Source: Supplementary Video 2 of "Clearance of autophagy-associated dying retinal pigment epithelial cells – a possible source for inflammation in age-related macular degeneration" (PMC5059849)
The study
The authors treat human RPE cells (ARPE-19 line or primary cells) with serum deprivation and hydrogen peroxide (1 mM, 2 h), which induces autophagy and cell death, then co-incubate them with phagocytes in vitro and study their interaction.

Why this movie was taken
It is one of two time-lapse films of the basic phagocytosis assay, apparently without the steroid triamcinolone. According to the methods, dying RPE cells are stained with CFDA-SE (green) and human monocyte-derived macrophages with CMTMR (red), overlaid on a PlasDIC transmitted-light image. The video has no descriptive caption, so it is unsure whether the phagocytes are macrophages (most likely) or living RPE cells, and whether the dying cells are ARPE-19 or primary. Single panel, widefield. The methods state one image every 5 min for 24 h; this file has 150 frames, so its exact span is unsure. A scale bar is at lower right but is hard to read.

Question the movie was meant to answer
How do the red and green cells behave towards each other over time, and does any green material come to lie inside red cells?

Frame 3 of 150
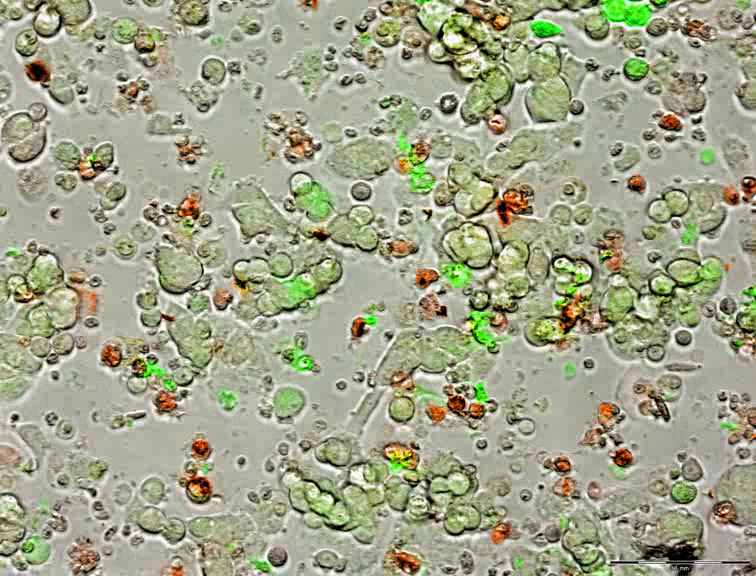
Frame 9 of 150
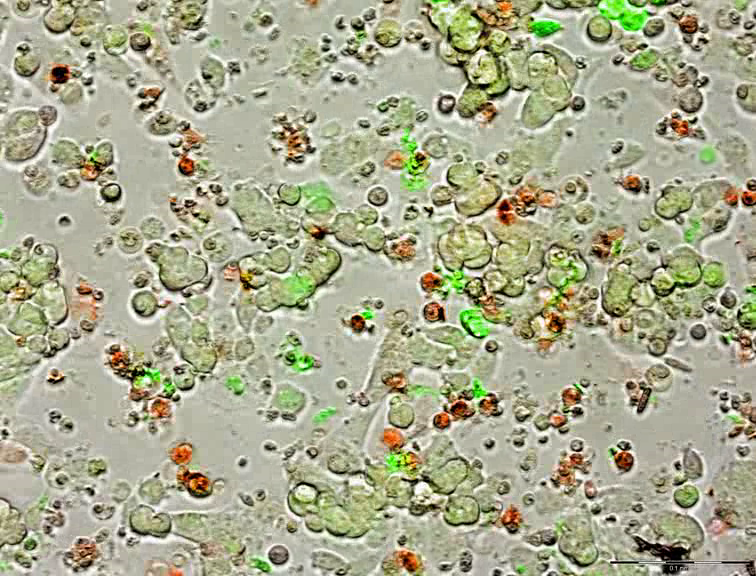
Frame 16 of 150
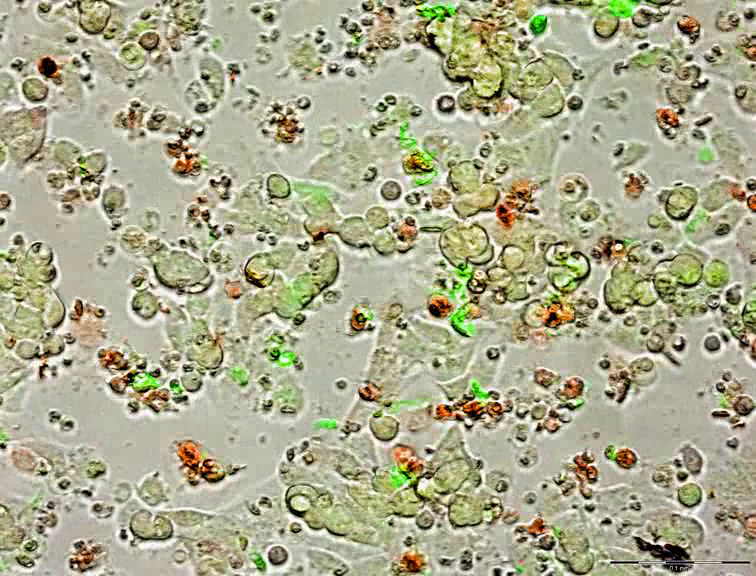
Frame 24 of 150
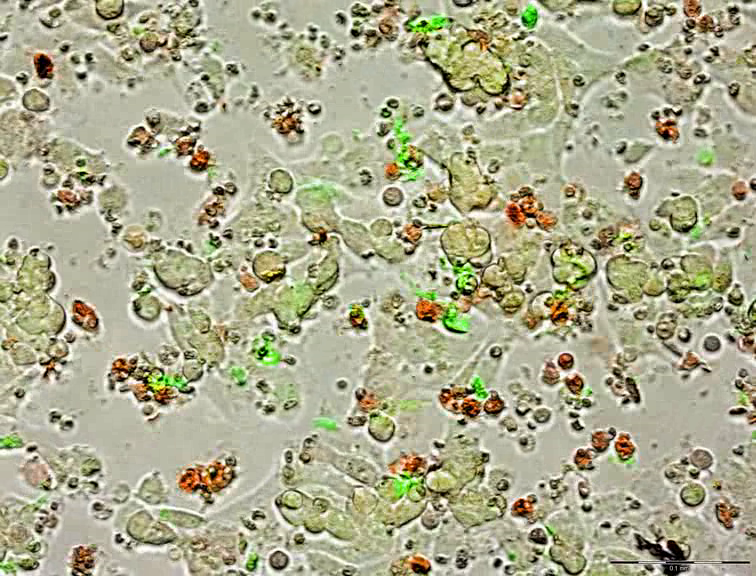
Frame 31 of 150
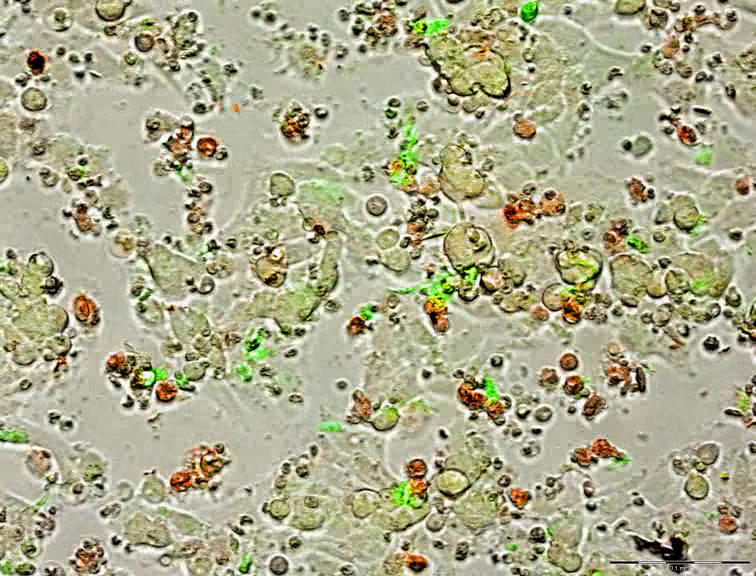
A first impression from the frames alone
A fragment smaller than the phagocyte appears to be held at the surface for nearly the whole movie without stable uptake. Seen: a CMTMR-labelled cell meets a small CFDA-SE fragment in the first frames. The fragment moves around the cell edge, comes to lie between two cells, and is still exposed at frame 150. Target size should not prevent uptake. Inference: binding and internalisation are uncoupled here. Possible causes are a 'don't-eat-me' signal, an incomplete bridging-molecule supply without serum, a stressed phagocyte, or two cells pulling on the same cargo.

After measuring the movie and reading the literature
Dead-cell debris stays stuck outside a scavenger cell
In one group of cells, green dead-cell debris stays against a red scavenger cell for almost the whole film without clearly entering it, but the debris is several shifting pieces, and similar long contacts elsewhere make this look like ordinary slow or incomplete clearance.

A macrophage clears a dying cell in two steps: it binds the corpse, then swallows it. The first reader saw one red cell hold one small green fragment throughout the movie without swallowing it, and read this as binding uncoupled from uptake. The decisive tests, depth stacks and an acid-sensitive target dye, cannot be run on this file, so the mechanism is untested.

What is seen, in 1 of 1 focal pair, is long contact. The green is free in frame 1, lies against the red cell from frame 2, and is still beside it at 150. A detector finds it in 149 of 150 frames, but the same detector fires at 44% of random positions, so viewing carries the claim. Exposure is not unbroken: pure green nearly vanishes in several frames of 61-74 and around 119-120, then returns. At 5 min per frame the contact lasts about 12 hours, though the movie's exact span is unsure.

'One fragment' does not hold. Two green pieces and a strand appear between frames 9 and 20; only from about 25 can one changing patch be followed.

'Without uptake' is undecided. The focal cell stays far less yellow than clearly yellow cells, with a slight late rise. The partner turns yellow around 68-74 and again later. Against control red objects, the pair's yellow is in the top 9% and 16% in two windows but ordinary at the end. A passing overlap explains this as well as nibbling does.

The pair is not unique. Three of three other groups that I picked by eye in this movie keep green against red for long spans. In Video 4 a larger green sphere stays beside a red cluster in 16 of 16 sampled frames; in Video 3 the green among red cells turns yellow. These are hand-picked cases, not rates, and whole-field touch counts were inconclusive.

The source paper expects bound but unswallowed cells: it removes them with trypsin before counting, works without human serum, and finds only 6.9% phagocytic macrophages at 8 hours. Figure 4 and Supplementary Figure 1 give uptake percentages and dot plots, not contact times. Tethering separable from engulfment is established (PMC4669813), and contact without engulfment has been filmed in flies (PMC7612538).

I judge this ordinary prolonged binding with incomplete uptake. A shared-cargo or target-specific stall in this one pair is not excluded, but has no direct support.

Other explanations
1. Replacement of pieces: supported for frames 9-20 (two pieces at once), about 40% there; about 10% after 25, where the patch looks continuous but was mostly viewed every second or third frame.
2. Partial uptake or nibbling by the partner: yellow rises at 68-74 and 115-124, but falls at 78 and is ordinary by 135-150. Overlap explains this equally well; about 20%.
3. Mostly internal with a protruding part: low focal yellowness to 126 speaks against, the late rise to 0.43-0.53 and the faint green at 119-120 leave room; about 12%.
4. Specific block (don't-eat-me signal, missing bridging molecule), stressed phagocyte, or tug-of-war: untested. Absent human serum is documented but common to all cells. Contact precedes the second cell, so sharing cannot explain the first about 16 frames. About 12%.
5. Mere proximity to dish-bound green: it moves with the cell; about 5%.
6. Channel lag as full cause: the patch stays in place over frames 35-43; about 3%.
Rear-dragging: mean cosine -0.13 against null -0.08 +/- 0.09, no support, no positive control.

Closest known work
Nearest: PMC4669813 (opened, passages): Mer mediates tethering and engulfment, separable by kinase activity; trypsin/EDTA removes tethered cells. Same: binding distinct from uptake. Differs: mouse bone-marrow macrophages, 4 C binding, not a long film of RPE debris. Left as new: only the length of one contact with shared RPE debris, cause untested.
PMC7612538 (opened, passages): overburdened Drosophila macrophages contact necrotic debris but fail to engulf it. Differs: in vivo, burden measured.
PMC6412543 (opened, passages): same protocol family with hESC-RPE targets, serum-free mixing and trypsin removal of bound cells; no contact timing in the passages read.
PMC4669715 (not opened, abstract): tethering receptors.

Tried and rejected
Green-minus-red 'inside' score: invalid, cannot be positive over a red cell. Attachment detector: too permissive alone. Touch counts against shifted masks: Video 3 above chance at 5, 50 and 100 (17/49/66 against 8.8/39.3/52.5) but not 140 (45 against 46.5); Video 4 only slightly above at 5 (23 against 20.5), below later; Videos 1 and 5 below throughout; thresholds not tuned, inconclusive. Rear-dragging: null. Yellow rise as proof of uptake: rejected after the control, and because a cell at the bottom of the field turns mostly yellow at 78-86 and shows green outside again at 104-150.

